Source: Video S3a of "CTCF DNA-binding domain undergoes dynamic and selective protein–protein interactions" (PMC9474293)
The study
The authors use a light-inducible reporter (optoDroplet) in living human HEK293T cells, together with purified proteins, to test whether the CTCF DNA-binding domain (DBD, zinc fingers 3-7) interacts with itself and with other nuclear proteins, and what such assemblies are like.

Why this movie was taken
It is the untreated control for a companion movie in which cells receive 3% 1,6-hexanediol, a compound that disrupts weak hydrophobic interactions. Cells were transfected with CTCF DBD fused to mCherry and Cry2, a protein that self-associates under blue light. Repeated 488 nm activation was applied to induce protein clusters ("droplets") in the nuclei; this movie is described as following them after activation. The single greyscale panel shows mCherry (561 nm), so brightness reports the fusion protein. Spinning disk confocal. The red clock runs from 0 to 3 min; 37 frames, about 5 s apart. The length of the white scale bar is not stated for this movie. Whether blue light continued during filming is not stated.

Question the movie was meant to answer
How do the light-induced opto-CTCF DBD clusters behave over about 3 min without any added compound?

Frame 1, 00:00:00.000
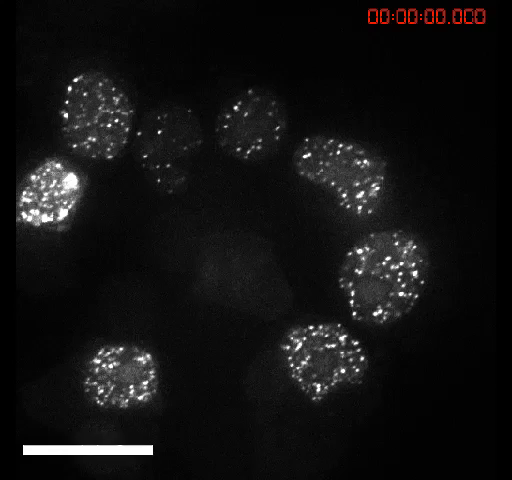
These HEK293T nuclei already hold the fusion protein in many separate clusters, so assembly happened before the clock starts. Each molecule joins CTCF zinc fingers 3-7, which bind DNA and are being tested for self-association, to mCherry and Cry2. Blue light makes Cry2 oligomerise, raising local valency so that weak contacts between the DBDs, or with nuclear partners, can build larger assemblies. In other optoDroplet work, Cry2 relaxes in the dark and clusters dissolve over minutes. This control therefore asks how far the clusters persist, move, fuse or shrink unaided, the baseline for judging hexanediol.

The mCherry signal is almost wholly nuclear, split between bright puncta and a dimmer dispersed pool that can probably exchange with them. Expression differs between cells: the brightest nucleus carries crowded puncta and one large mass, dim nuclei have only a few, and one very faint cell shows none. That fits concentration-dependent assembly, although a faint cell could also lie out of focus. In several nuclei the puncta avoid a smooth, evenly labelled interior region, probably a nucleolus, and lie in the surrounding nucleoplasm, many near the nuclear edge. A single frame cannot show whether these clusters are liquid, gel-like or anchored to chromatin.

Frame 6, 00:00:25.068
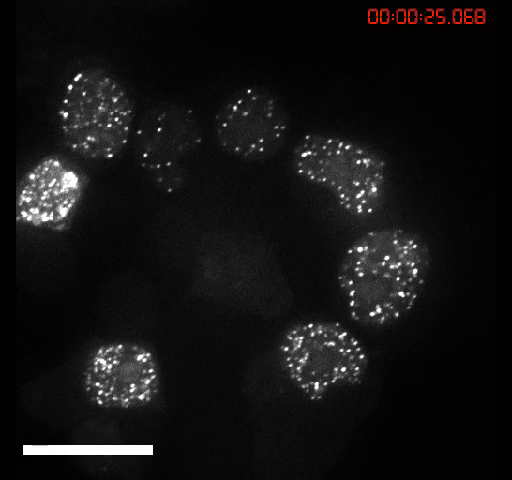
The opto-CTCF DBD clusters persist through these 25 s without dissolving, so Cry2 relaxation, if it has begun, has not yet taken them apart. Many brighter puncta can be followed in the same nuclear neighbourhood, each making only small local shifts, which suggests confined motion. Surrounding chromatin probably cages them, or DBD binding to DNA tethers them; the movie cannot separate these.

Some clusters that touch appear to join. In the large oval nucleus, two equally bright, touching puncta between the nucleolus-like regions become one rounder body between 20 and 25 s, with the local signal roughly conserved, as expected of liquid-like fusion. At the bent nucleus's edge a close pair also draws into one compact spot by 15 to 25 s, although a longer cluster beside it stays elongated, and a pair near the edge of the round nucleus with the clear nucleolus-like region closes up too. In one optical section, partners lying over each other could look the same. Some weak puncta in the dim nuclei fade while others appear, and the nucleolus-like regions remain free of puncta.

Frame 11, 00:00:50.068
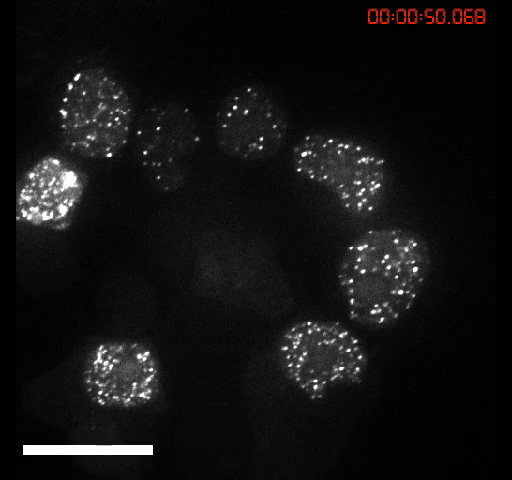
The opto-CTCF DBD clusters still persist at 50 s, and most bright ones keep their neighbourhoods, including those at the nuclear edge and around the nucleolus-like regions. This extends the evidence for confined motion. What happens after contact differs from cluster to cluster. In the large oval nucleus, the body formed from two puncta at 25 s stays single and compact throughout, which strengthens the reading that they fused. At the bent nucleus's edge, the compact spot instead stretches again and separate neighbours reappear by 45 to 50 s, so those clusters were probably only touching or lying over each other. Some clusters can therefore coalesce, while others stay apart, perhaps because chromatin holds them or their interiors are stiff.

In the notched nucleus, an irregular, partly looped group of clusters gradually gives way to fewer, more separate puncta, through local compaction, partial loss or movement out of focus. The dim round nucleus also shows fewer weak puncta, while in its dim neighbour some brighten as others fade, which fits movement through the optical section. Slow Cry2 relaxation could contribute to the fading, but no general dissolution is visible.

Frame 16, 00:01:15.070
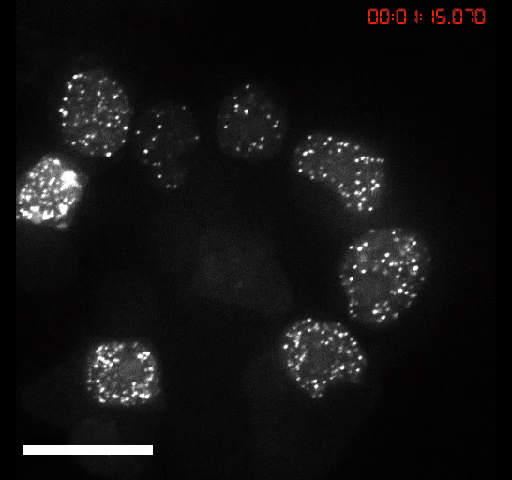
The opto-CTCF DBD assemblies are in a near-steady state: at 1 min 15 s they remain compact, numerous and nuclear, with no general move toward the dispersed pool. Cry2 contacts have therefore not relaxed enough to dismantle them, or stray blue light is renewing them. The dim round nucleus keeps a similar number of puncta, so the earlier loss of weak ones there has not continued, which favours focus changes over progressive dissolution.

Clusters still jostle within small territories. In the large oval nucleus most of the brightest puncta hold their arrangement, but the file of puncta along the nuclear edge beside the lower nucleolus-like region dims while the rest of that nucleus stays bright. Such a local loss fits that edge tilting out of the optical section better than a general relaxation of Cry2, although local dissolution is possible. The row at the edge of the bent nucleus stays as separate spots. Restraint by chromatin or DNA binding, or slow-relaxing interiors, could keep such neighbours apart. This does not rule out liquid-like exchange of molecules, which this movie cannot measure.

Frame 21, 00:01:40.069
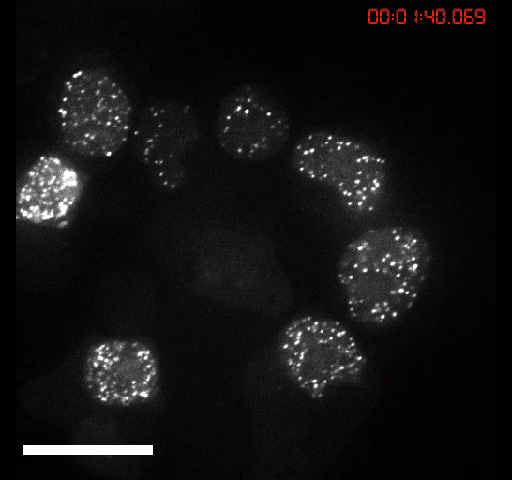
The opto-CTCF DBD clusters remain assembled at 1 min 40 s, and the dispersed nuclear pool has not clearly risen, so this control still shows no general dissolution. The bright puncta of the bent nucleus, including the row at its edge, keep nearly the same layout, as expected if chromatin or DNA binding confines them.

In the large oval nucleus two neighbours on the band between the nucleolus-like regions appear to fuse: a small companion lies beside a bright punctum at 1 min 20 s, the two join at 1 min 25 s, and by 1 min 30 s they form one larger, smooth body with the local signal conserved. It is still single at 1 min 40 s. Nearby, the body that formed from a pair at 25 s dims without splitting, probably by leaving the optical section. In the two dim nuclei some puncta fade as others brighten, for the same probable reason. The large mass in the brightest nucleus becomes less sharply peaked while the total signal in and around it stays constant, so it has probably turned or loosened and has not lost protein. Fusions are few, and there is still no clear trend toward fewer, larger bodies.

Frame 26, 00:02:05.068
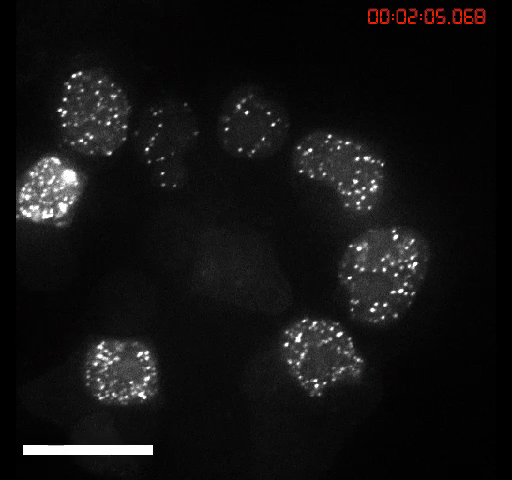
The opto-CTCF DBD clusters are still assembled at 2 min 5 s, but a few places now show fewer or weaker puncta, so slow loss deserves watching. In the large oval nucleus, the group near the edge beyond the lower nucleolus-like region loses its weakest members, one survivor brightens, and an isolated neighbour dims. The group's combined signal falls only slightly, so merging, refocusing and partial dissolution all remain possible. The body that fused on the band above fades soon after 1 min 40 s, more likely by leaving the optical section than by dissolving so fast alone. The dim round nucleus also shows fewer puncta, while its dimmer neighbour keeps a similar number. The dispersed pool creeps up by a few per cent in some brighter nuclei, such as the notched one; protein leaving clusters could cause this, as could blur from puncta going out of focus.

In the brightest nucleus, the large mass persists with unchanged total signal, still less sharply peaked than at 1 min 15 s. The bent nucleus keeps its edge row as separate spots, and puncta still line the band between the two nucleolus-like regions of the oval nucleus, consistent with continued confinement by chromatin or DNA binding.

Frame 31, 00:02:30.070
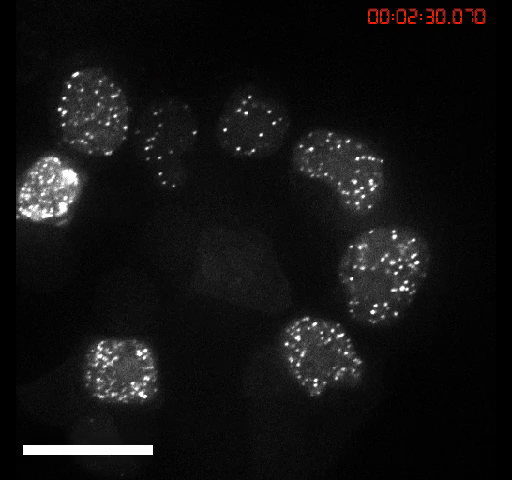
The opto-CTCF DBD clusters still show no widespread disassembly at 2 min 30 s, and their number across the nuclei is almost unchanged since 2 min 5 s. In the large oval nucleus, the group beyond the lower nucleolus-like region keeps its main members, and the isolated punctum beside it, which had dimmed, brightens again. Its dimming was therefore probably movement through the optical section, although re-formation cannot be excluded. The dim round nucleus, by contrast, continues to lose a few puncta, so slow loss there remains open.

Positions still shift locally. The puncta lining the band between the two nucleolus-like regions become sparser in its middle, while those toward one nuclear side regroup, and one punctum in a short row there brightens beside its neighbours. Better focus, or material gained from a neighbour, would explain that. Conversely, a bright elongated cluster in the notched nucleus gives way to smaller separate spots, and the bent nucleus's edge row shows more distinct members. The clusters thus show no net coarsening, which fits chromatin or DNA-binding restraint or slow-relaxing interiors.

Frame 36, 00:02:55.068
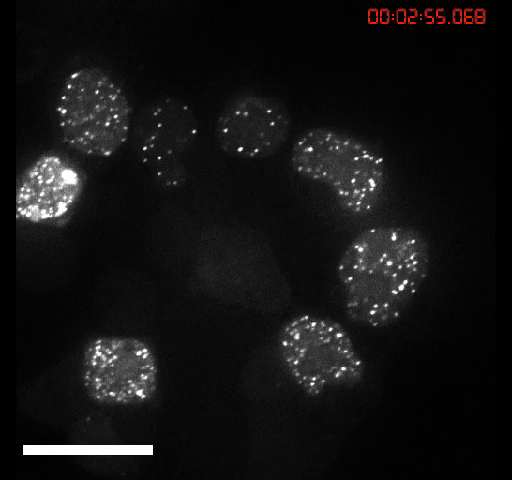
The opto-CTCF DBD clusters remain assembled at 2 min 55 s, so over nearly the whole control neither Cry2 relaxation nor bleaching has returned the nuclei to a dispersed state. This is the baseline for hexanediol: widespread loss within this time would not be expected from the untreated behaviour seen here.

Some neighbours draw closer. In the short row beside the lower nucleolus-like region of the large oval nucleus, the small companion of the brightest punctum dims, the bright one briefly broadens at 2 min 50 s, and a single rounder body remains at 2 min 55 s. Fusion is likely, though the companion may have left focus; the next neighbour comes up against this body and stays distinct. The bent nucleus's edge row keeps about five or six separate spots, while a tight group near the same edge packs into an elongated mass that does not round up, as touching clusters that resist fusion would. The dim round nucleus loses several puncta at one pole, where the nuclear outline also retreats and leaves a haze. That pole has probably tilted or drawn out of the section, so the loss there need not be dissolution, and the small rise in its dispersed signal may be blur.

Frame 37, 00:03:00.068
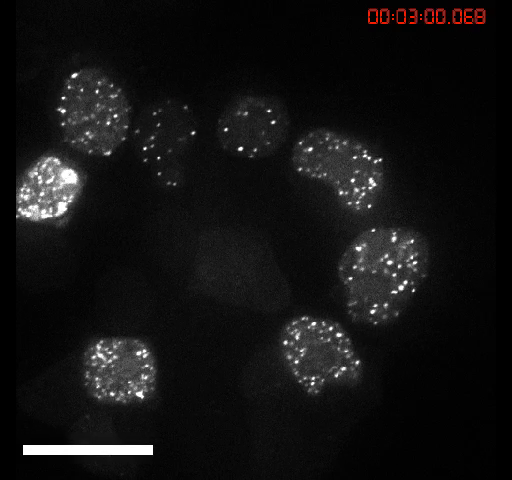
The opto-CTCF DBD clusters end the 3 min control still assembled, with only local shifts in this last 5 s. Unaided Cry2 relaxation has therefore not dismantled them on this timescale, unless stray blue light kept renewing the contacts. The dispersed pool is now slightly above its starting level, by about 7 to 11% in four of the brighter nuclei and hardly at all in the large oval and bent ones. A little protein may have left the clusters, or puncta drifting from focus may have blurred into it.

Close neighbours mostly stay individual. In the bent nucleus, the edge row keeps its separate spots, and the tight group near that edge is again lumpy and elongated and has not rounded into one body. The slanted group in the large oval nucleus also keeps separate members. A punctum at that nucleus's edge dims while one brightens at the edge of a dim nucleus, probably through movement across the optical section.

Overall, the clusters look persistent, confined and slow to coarsen, with occasional probable fusions, consistent with chromatin restraint, DNA binding or viscous interiors. Their molecular exchange and hexanediol sensitivity remain untested here.

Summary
Opto-CTCF DBD combines zinc fingers 3-7 with mCherry and Cry2. Blue light makes Cry2 oligomerise, raising local valency so that weak DBD contacts, with itself or with nuclear partners, can probably build clusters. These HEK293T nuclei already held many clusters at 0 s, alongside a dispersed pool. Puncta that could be followed for most of the film moved only about 2 to 3% of a nuclear diameter relative to their own nucleus. A few neighbours in the large oval nucleus probably fused: a pair became one round body at 20 to 25 s and stayed single, and others joined at about 1 min 25 s and 2 min 50 s. Contact did not always lead to fusion, since a pair at the bent nucleus's edge drew together by 25 s and separated again by 50 s. Chromatin or DNA binding probably confines the clusters; in simulations of nucleoli, the chromatin network likewise hinders droplet coalescence (PMC8613291). Stiff interiors could also resist fusion.

The near-steady state is not perfect. The detected puncta fall by only about 6% over 3 min, but the signal concentrated in them falls by nearly a fifth, while the dispersed pool rises by about 5%. The total nuclear signal does not drop, so bleaching explains little. Slow Cry2 relaxation or a small focus change could contribute.

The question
Without added compound, most clusters persist for 3 min, move within small territories, occasionally fuse, and show no widespread dissolution. Modest loss occurs in places, most evidently in the dim round nucleus, which goes from about twenty puncta to twelve, partly because one pole leaves the optical section. For comparison, in the similarly timed movie that is probably the hexanediol companion, the same count falls by about half and the dispersed pool rises by about twice as much.

The movie answers the question clearly for overall persistence, but only partly for how the clusters behave. A single optical section cannot firmly separate fusion or dissolution from movement out of focus, and unknown blue-light exposure leaves intrinsic stability unresolved. In other cells, small aggregates of some Cry2 variants took up to 10 min to dissociate in the dark and large ones persisted for at least an hour (PMC5601944), so 3 min may be too short to see relaxation. Molecular exchange and hexanediol sensitivity are not tested in this movie.

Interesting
1. Nucleolus-like regions contain dispersed fusion protein but almost no puncta throughout. The protein may enter yet lack the DNA or partners needed to cluster, or dense nucleolar material may block assembly. The exclusion is clear, but the region's identity is only probable. A nucleolar marker and a DNA-binding mutant would test this.

2. The dim round nucleus loses puncta, but its even dimmer neighbour keeps about fifteen throughout. Low expression alone therefore does not predict loss, which argues against clusters near an assembly threshold simply dissolving first; tilt of the round nucleus is a likelier cause. Confidence is moderate, from two nuclei. Volumetric imaging in controlled darkness, with cells sorted by expression, would test it.

3. Puncta form short, straight rows, at the bent nucleus's edge from about 50 s onward and in the large oval nucleus. They might follow chromatin boundaries or fibres. Confidence is low: chance alignment is possible, and video compression adds straight edges, including one that cuts the end of the bent nucleus's row. Co-imaging DNA and lamin at higher resolution, compared with randomised positions and Cry2-mCherry alone, would test it.

